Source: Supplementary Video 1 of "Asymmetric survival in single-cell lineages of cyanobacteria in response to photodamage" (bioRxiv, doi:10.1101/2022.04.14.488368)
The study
The authors grow the marine cyanobacterium Synechococcus sp. PCC 7002 in a flat layer on an agarose pad under red growth light at 37 °C, give pulses of UV-A (395 nm) of varying strength and duration to damage photosystem II, and follow single cells by time-lapse microscopy.

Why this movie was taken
It is the low-irradiation condition (about 1.3 mW for 0.5 s), one of three doses compared. Two strains share the pad: a wild-type colony (top) and a Δcpc colony (bottom), a mutant lacking the cpcB-F operon and so the phycobilisome rods. Panels: brightfield (left), chlorophyll fluorescence (middle), phycobilisome fluorescence (right). Brighter colours mean more signal; each channel is scaled to its maximum over the movie. Images were taken every 30 min: about 10 h before the pulse, then up to 22 h after. The pulse is not labelled in the sample frames; from the timing it should fall near frame 19-20. No clock or scale bar is visible.

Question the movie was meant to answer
How do growth, division and pigment fluorescence of each strain compare before and after a low UV-A dose?

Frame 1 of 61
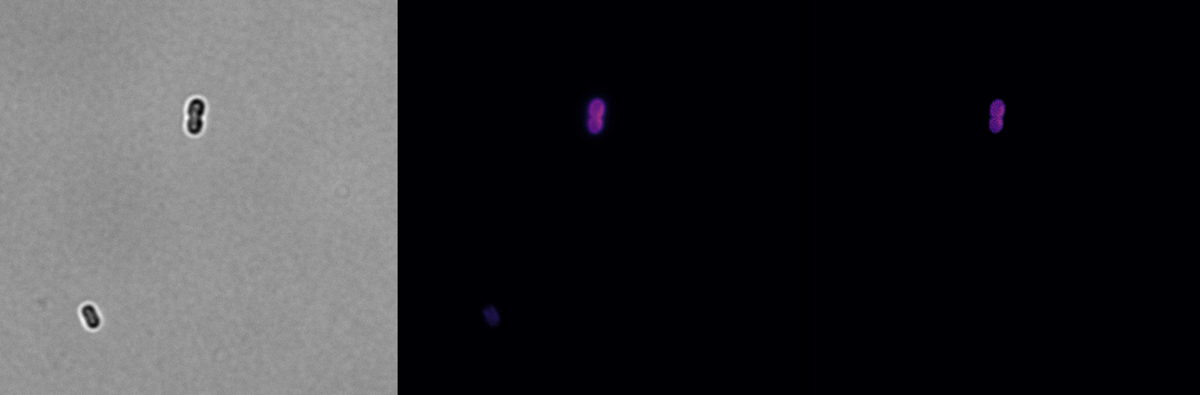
Each founder on this pad is a self-contained photosynthetic cell that will build a flat colony by binary fission. Its thylakoid membranes carry chlorophyll-binding photosystems, and phycobilisomes docked on their surface harvest light: phycocyanin rods absorb orange-red light and pass the energy through an allophycocyanin core to chlorophyll. Photosystem II then splits water and starts the electron flow that pays for growth. UV-A is known to damage photosystem II, probably starting at its manganese cluster, and cells recover by replacing the D1 protein. The coming low dose asks whether growth and pigment fluorescence withstand that damage, and whether losing the rods changes the outcome.

Before the pulse, the wild-type founder is late in division, its midcell constriction separating two lobes that both fluoresce for chlorophyll and phycobilisomes, so both future daughters inherit pigmented membranes. The Δcpc founder is a shorter rod with no clear constriction, probably earlier in its cycle. It shows no visible phycobilisome signal, as expected without rods, although any remaining cores could fall below this scaling. Its chlorophyll signal is also much dimmer, which may reflect less energy reaching chlorophyll or a different photosystem content; fluorescence alone does not measure chlorophyll amount. One frame cannot yet show either growth rate.

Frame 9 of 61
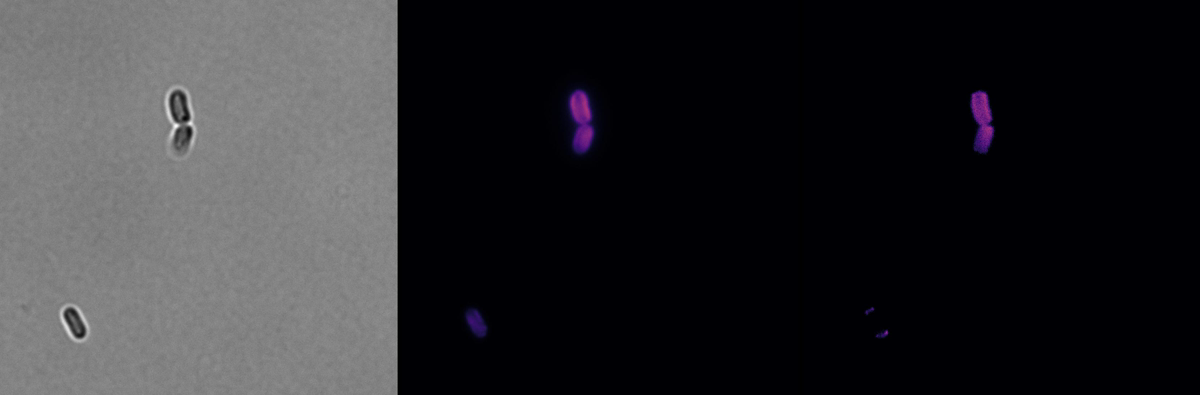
Both founders are growing on photosynthesis before the UV-A, but the wild type is ahead. Within the first 2 h its midcell constriction closes to a thin junction, probably as the FtsZ-guided division machinery builds new wall inward, and over the full 4 h both daughters elongate to nearly double the pair's combined length. The daughters stay in line for about 2 h after the junction closes and pivot into an angle only at the end, suggesting that the remaining wall coupling weakens slowly while continued elongation pushes them out of line. Both stay bright for chlorophyll and phycobilisomes, so pigment production is keeping pace with growth; the dimmer far end of one daughter is probably lifting out of focus.

The Δcpc cell lengthens by roughly a third without constricting. Without rods it probably captures less of the red growth light, though one cell cannot establish a strain difference. Its chlorophyll signal rises slightly, and faint phycobilisome-channel signal emerges near its poles. This could be leftover allophycocyanin cores on peripheral thylakoids just crossing the display threshold, rather than rods returning.

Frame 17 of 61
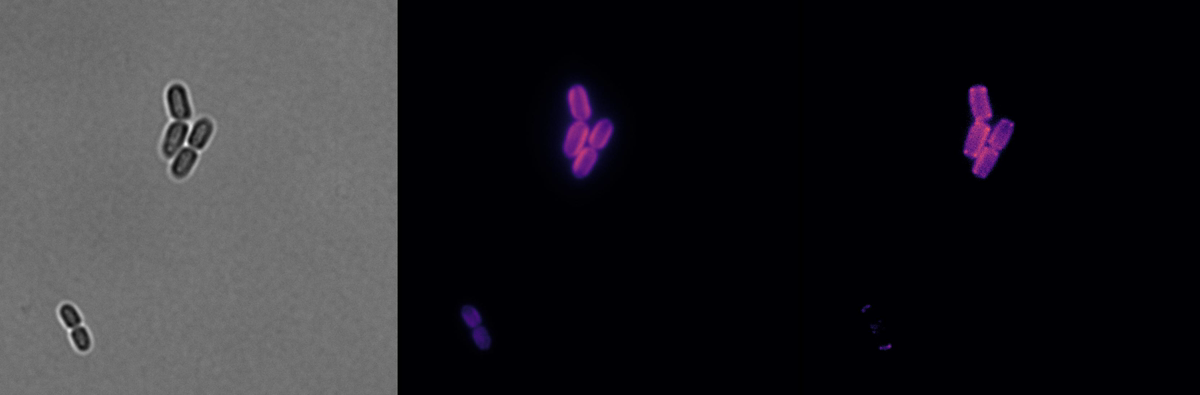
Each wild-type sister completes another growth-and-division cycle before the UV-A, turning two cells into four. The pair first bends sharply at its old junction, then both sisters elongate, pinch at midcell and divide almost together at about 7 h, as expected for sisters that inherit similar size and cell-cycle state. That is about 5 h after their own septum closed, but their cell area is now doubling every 3.3 h or so. Once the upper pair is nearly cut through, one daughter swings alongside its cousins, so the chain begins folding into a flat colony. Chlorophyll and phycobilisome signals stay high in all four cells, showing that pigment production keeps pace with their roughly doubled combined length.

The Δcpc founder now divides too: it lengthens by roughly half, constricts, and becomes two joined lobes at about 7 h. Its area doubles only about every 6 h. In Synechocystis, a mutant that assembles only the allophycocyanin core also grows more slowly on light and CO2 (PMC4143364), which fits poorer light harvesting, though this is still one lineage. Its chlorophyll signal stays dim, and faint phycobilisome-channel foci appear at the constriction as well as the old poles. Residual cores may be more detectable where membranes curve around forming cell ends, but optical edge effects remain possible.

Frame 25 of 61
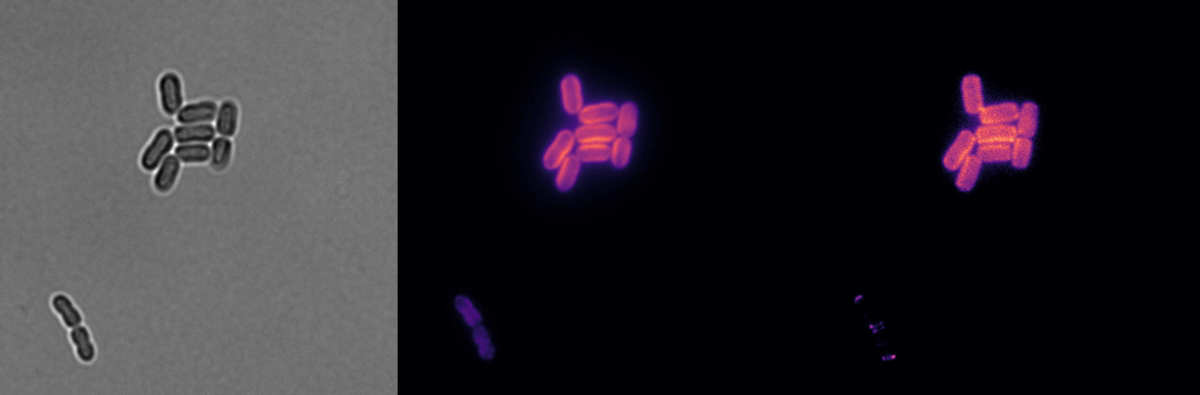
The low UV-A dose does not stop the wild-type cell cycle. All four cells elongate and divide, three by about 10.5 h and the last by 11 h, giving eight roughly 3.5 h after the previous round. Colony area doubles about every 3.4 h, against 3.3 h before. Enough photosystem II probably stays active, or is repaired quickly through D1 replacement, to fund growth.

A fluorescence jump between 9 and 9.5 h probably marks the pulse. Wild-type phycobilisome signal rises by about a quarter, too abruptly for new pigment alone, while chlorophyll dips by about an eighth for one frame in both strains. Antennae briefly passing less energy to reaction centres would push the channels apart like this, though the dip could be an illumination change. Chlorophyll recovers by the next frame; both signals then stay above their earlier level and climb gently, partly from neighbours' overlapping glow. In the study's two stronger-dose movies the phycobilisome jump at the same point is larger in order of dose, so UV-A is a better cause than an acquisition change.

The joined Δcpc daughters lengthen by about 40% and both begin constricting, so growth continues. Their phycobilisome-channel signal flares beyond the foci across the cell bodies, then fades over about 3 h; chlorophyll stays dim.

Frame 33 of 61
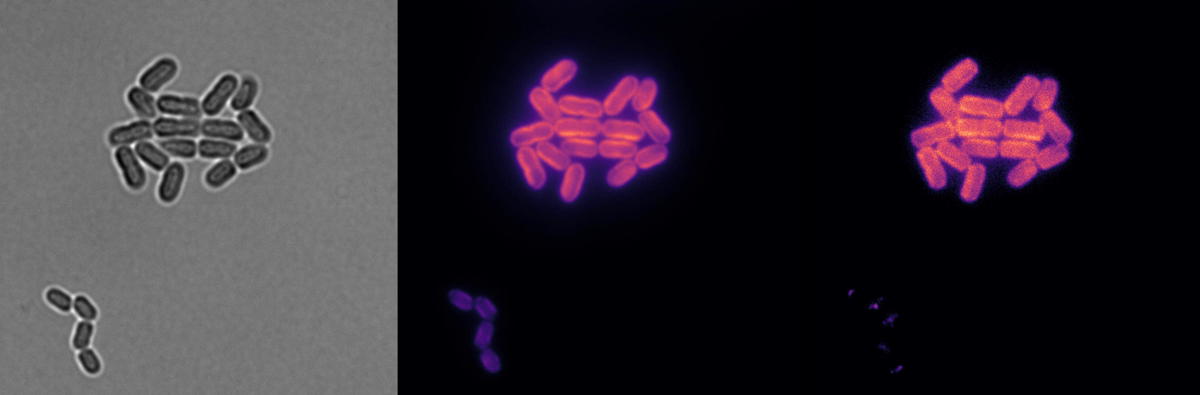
About 6.5 h after the UV-A pulse, the wild type is still doubling at close to its pre-pulse pace, so photosystem II damage has not visibly limited growth. All eight cells elongate and divide, most pinching within about 2 h and one outer cell lagging, giving sixteen about 3 to 3.5 h after the previous round. The daughters then keep lengthening side by side. Sister chains along both edges stay fairly straight at first, then buckle and splay at their junctions within about an hour, probably because growing central rows push outward while the septal links weaken.

Wild-type phycobilisome and chlorophyll fluorescence both sit on a plateau above their pre-pulse level, and the ratio between them is back near its earlier value. Any loss of energy transfer from antenna to chlorophyll was therefore probably brief. What persists is a moderate rise in both channels, which could be a lasting adjustment of the photosynthetic membranes, light added by crowding neighbours, or both.

The two Δcpc cells finish constricting into four, and their chain later kinks. Their total size rises by only about 40-45%, so this lineage remains slower, as before the pulse. Faint phycobilisome-channel foci stay near poles and junctions, with chlorophyll still dim.

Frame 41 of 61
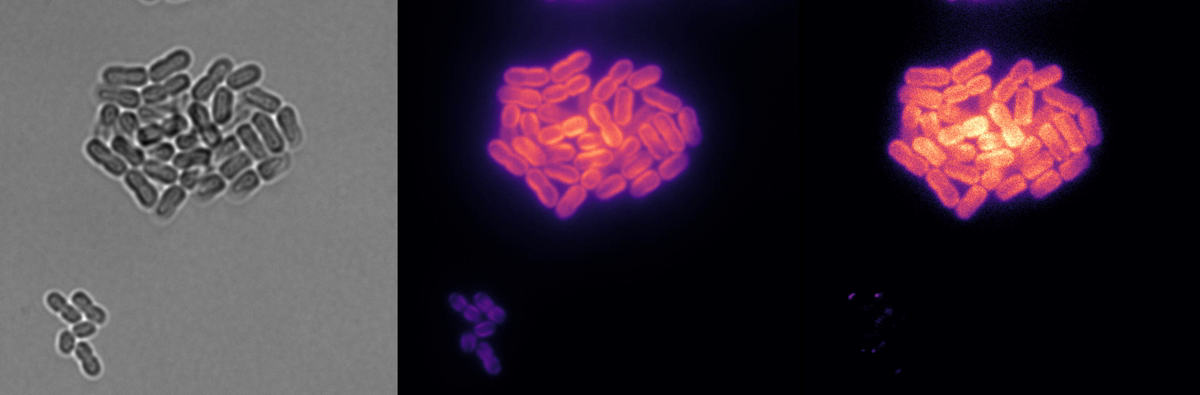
The wild type has outgrown a single layer. About 10.5 h after the UV-A pulse, its sixteen cells have elongated and divided again, most within 2 h and an outer cell on the lower edge later, giving roughly thirty-two. The pace is close to earlier cycles, and several rim cells are already pinching again, so no delayed growth penalty appears. Rim daughters pivot outward, but hemmed-in central cells overlap and lose sharp outlines from about 1 h onward, probably because elongation pushes some up over their neighbours.

The brightest phycobilisome signal follows in this crowded core, while rim cells change less. Stacked cells adding their light explains this more simply than extra rods or a late UV-A response, though local shading could also alter pigment.

The Δcpc cells still lag but persist: one inner cell divides midway and its daughters swing apart, then the other three constrict. Their total area grows by about a third, somewhat less than in earlier intervals. Their chlorophyll stays dim, and the residual phycobilisome-channel foci fade to less than half their summed signal, perhaps because the cores responsible are diluted by growth, although a small loss sinks easily below this display threshold.

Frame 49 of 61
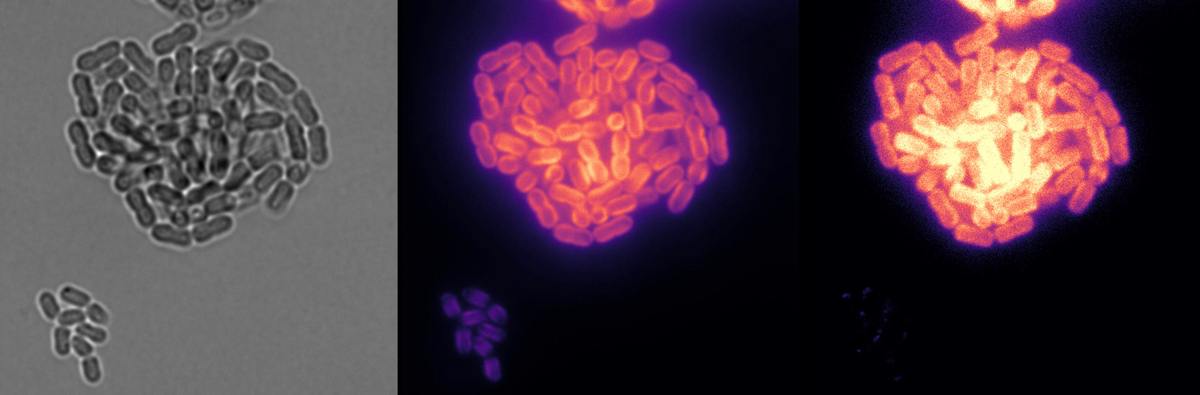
The wild-type colony is turning three-dimensional while still growing about 14.5 h after the UV-A pulse. Many rim cells divide within the first 1.5 h, then lengthen, and some are pinching again by the end. Yet the colony's footprint expands only about 1.6- to 1.7-fold, so part of the growth is probably going upward. From about 2 h, several core cells appear as discs: rods probably tipped on end, squeezed by elongating neighbours. Rim cells increasingly lie along the boundary.

Phycobilisome fluorescence climbs steeply in the core, while chlorophyll rises less. Overlapping and upright cells should brighten both channels, so shading-driven antenna change remains possible alongside stacking, although separate scaling limits the comparison. A similarly pigmented neighbouring colony reaches the upper edge and may add stray glow.

The Δcpc cells finish their pending divisions within the first hour, giving eight, then mainly lengthen and shift into a compact cluster, adding about a third to their area in 4 h. Late in the interval a dark granule appears at one pole of one cell and a fainter one in another, perhaps a storage body such as polyphosphate; brightfield cannot identify it. Chlorophyll stays dim and residual phycobilisome-channel foci remain sparse.

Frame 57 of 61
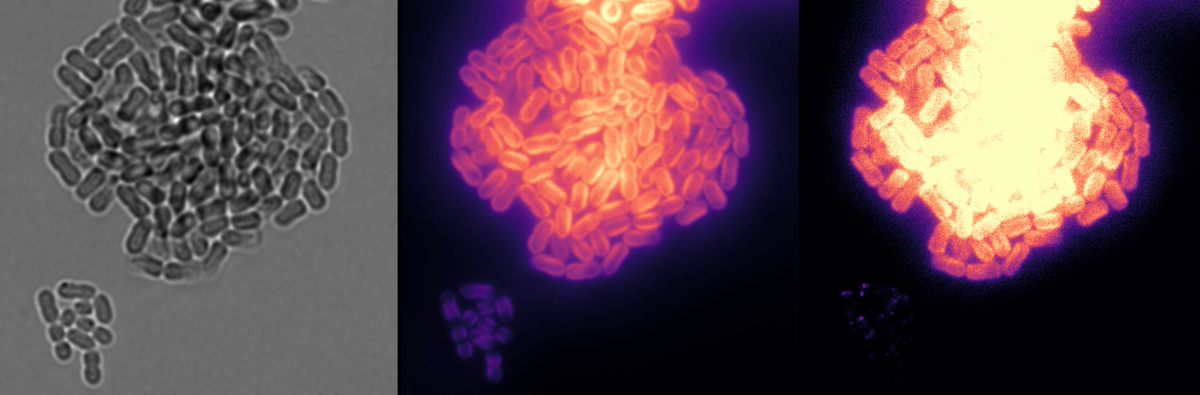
The wild-type colony is still growing about 18.5 h after the UV-A pulse, and it is now merging with its neighbour. Many rim cells divide within the first 1.5 h, their daughters then lengthen, and a few are pinching again by the end. The footprint expands only about 1.4-fold over 4 h, and core cells increasingly overlap. Growth is therefore probably going upward, although slower division in the crowded core cannot be excluded.

Phycobilisome fluorescence reaches the display ceiling first in the core and near the neighbour, then across most of the interior, while chlorophyll rises modestly. Rim cells change little, which argues against a colony-wide late UV-A response. Stacking and stray glow probably contribute; shade-enlarged antennae or weaker energy transfer could explain the mismatch, but clipping prevents a fair comparison.

The Δcpc lineage is now slowing. Three of its eight cells divide, one after about 1 h and two nearer 3 h, giving eleven, but total area rises by only about a fifth in 4 h, against about half before the pulse. It slowed gradually rather than at the pulse, so crowding, shading or a change in the pad are as plausible as delayed light damage. Dark granules persist in a few cells. Residual phycobilisome-channel foci become more numerous as cells multiply, and chlorophyll stays dim.

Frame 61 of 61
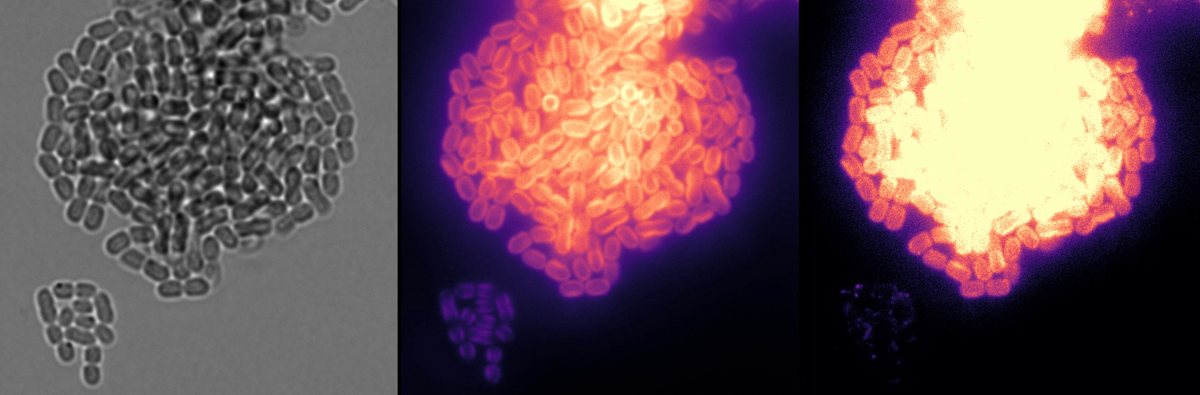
The wild-type colony ends the movie still dividing, about 20.5 h after the UV-A pulse. Over these 2 h many long rim cells pinch into short end-to-end daughters. The lower lobe pushes outward as its outermost cell divides, and a gap opens beside it where neighbouring chains part. Inside, growing cells close the remaining holes, so the footprint widens only slightly.

Saturated phycobilisome signal spreads outward as those holes fill, while cells in the single-layer rim hold nearly steady. This supports overlap and stray glow over a late pigment response in every cell, though antenna changes in the hidden core remain untestable.

The Δcpc cluster changes little: two cells divide, giving thirteen, and total area rises by only about 6%. Chlorophyll stays dim. Its phycobilisome-channel signal roughly doubles, but much of this is haze reaching it from the wild-type colony. Neither lineage broke its growth at the low dose, and the Δcpc lag predates it, so photosystem II damage was probably mild or quickly repaired, although brief inhibition could escape 30-min sampling. The Δcpc lineage did slow gradually in later hours while wild-type rim cells kept dividing; its cause is not shown.

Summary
Each cell uses thylakoid photosystems to turn light into growth. Phycobilisomes feed light energy to chlorophyll, and photosystem II supplies electrons from water. Division products stay together and build a colony.

The wild-type founder, already constricting at 0 h, becomes two cells by about 2 h, four at 7 h, eight at 10-11 h, sixteen at 13-14 h and about thirty-two at 17-18.5 h. After a slower first cycle of about 5 h, divisions come about every 3.5 h. The UV-A pulse, at about 9-9.5 h, does not break this rhythm. Daughters pivot at their junctions and pack together. Central cells start to overlap from about 17 h and some tip upright from about 22 h, while rim cells keep dividing to 30 h as the colony merges with a neighbour.

The Δcpc founder becomes two joined cells at 7 h, four at 13 h, eight by 21 h and thirteen by 30 h. Poorer light capture probably explains its lag; a core-only Synechocystis mutant also grows slowly on light and CO2 (PMC4143364). Its growth slows further in the last third of the movie. Its chlorophyll stays dim and its phycobilisome-channel signal is mostly limited to small foci.

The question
The movie answers this partly. Neither strain's growth breaks at the pulse: area doubles every 3.3 h before and 3.4 h after in wild type, and every 6.1 h before and 6.5 h after in Δcpc (frames 10-19 against 20-29). Δcpc later slows, to about 8 h in frames 29-37 and about 14 h in frames 49-57, too gradually to assign to the pulse. Wild-type phycobilisome fluorescence jumps by about a quarter between frames 19 and 20 while chlorophyll dips by about an eighth for one frame; both then settle above their earlier level, with their ratio back near its old value within a few hours. In Δcpc, chlorophyll dips similarly and the phycobilisome channel flares across the cells, fading over about 3 h. After frame 41, stacking, stray glow and clipping make wild-type core intensities unreliable. Each strain has one founder and no unirradiated control is shown. Mild or quickly repaired photosystem II damage is therefore inferred, not measured.

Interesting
1. At the pulse, phycobilisome signal rises as chlorophyll falls, then chlorophyll recovers. Antennae may briefly pass less energy to reaction centres (moderate confidence that UV-A causes the rise, since the jump is larger in the stronger-dose movies; low on mechanism, since the dip could be an illumination change). Mock-pulsed controls, fluorescent calibration beads and single-cell emission spectra or lifetimes would separate these.

2. Δcpc cells show phycobilisome-channel foci near poles and division sites. These may be leftover allophycocyanin cores at curved membranes, or an optical edge effect (moderate confidence that the pattern is real, low on its identity). Tagging a core protein and adding a mutant lacking allophycocyanin would test this.

3. Δcpc slows late, when dark granules have appeared in a few cells. Crowding, shading, a changing pad or delayed damage could each contribute (low confidence in any). An unpulsed Δcpc colony followed for the same time, with polyphosphate staining, would help separate them.

4. Core wild-type cells appear as discs from about 22-24 h, so crowding probably tips rods upright and starts a second layer (fairly confident). Self-shading might then enlarge antennae in buried cells (speculative). Confocal stacks would show orientation, and stiffer agarose or varied light would test the roles of pressure and shading.

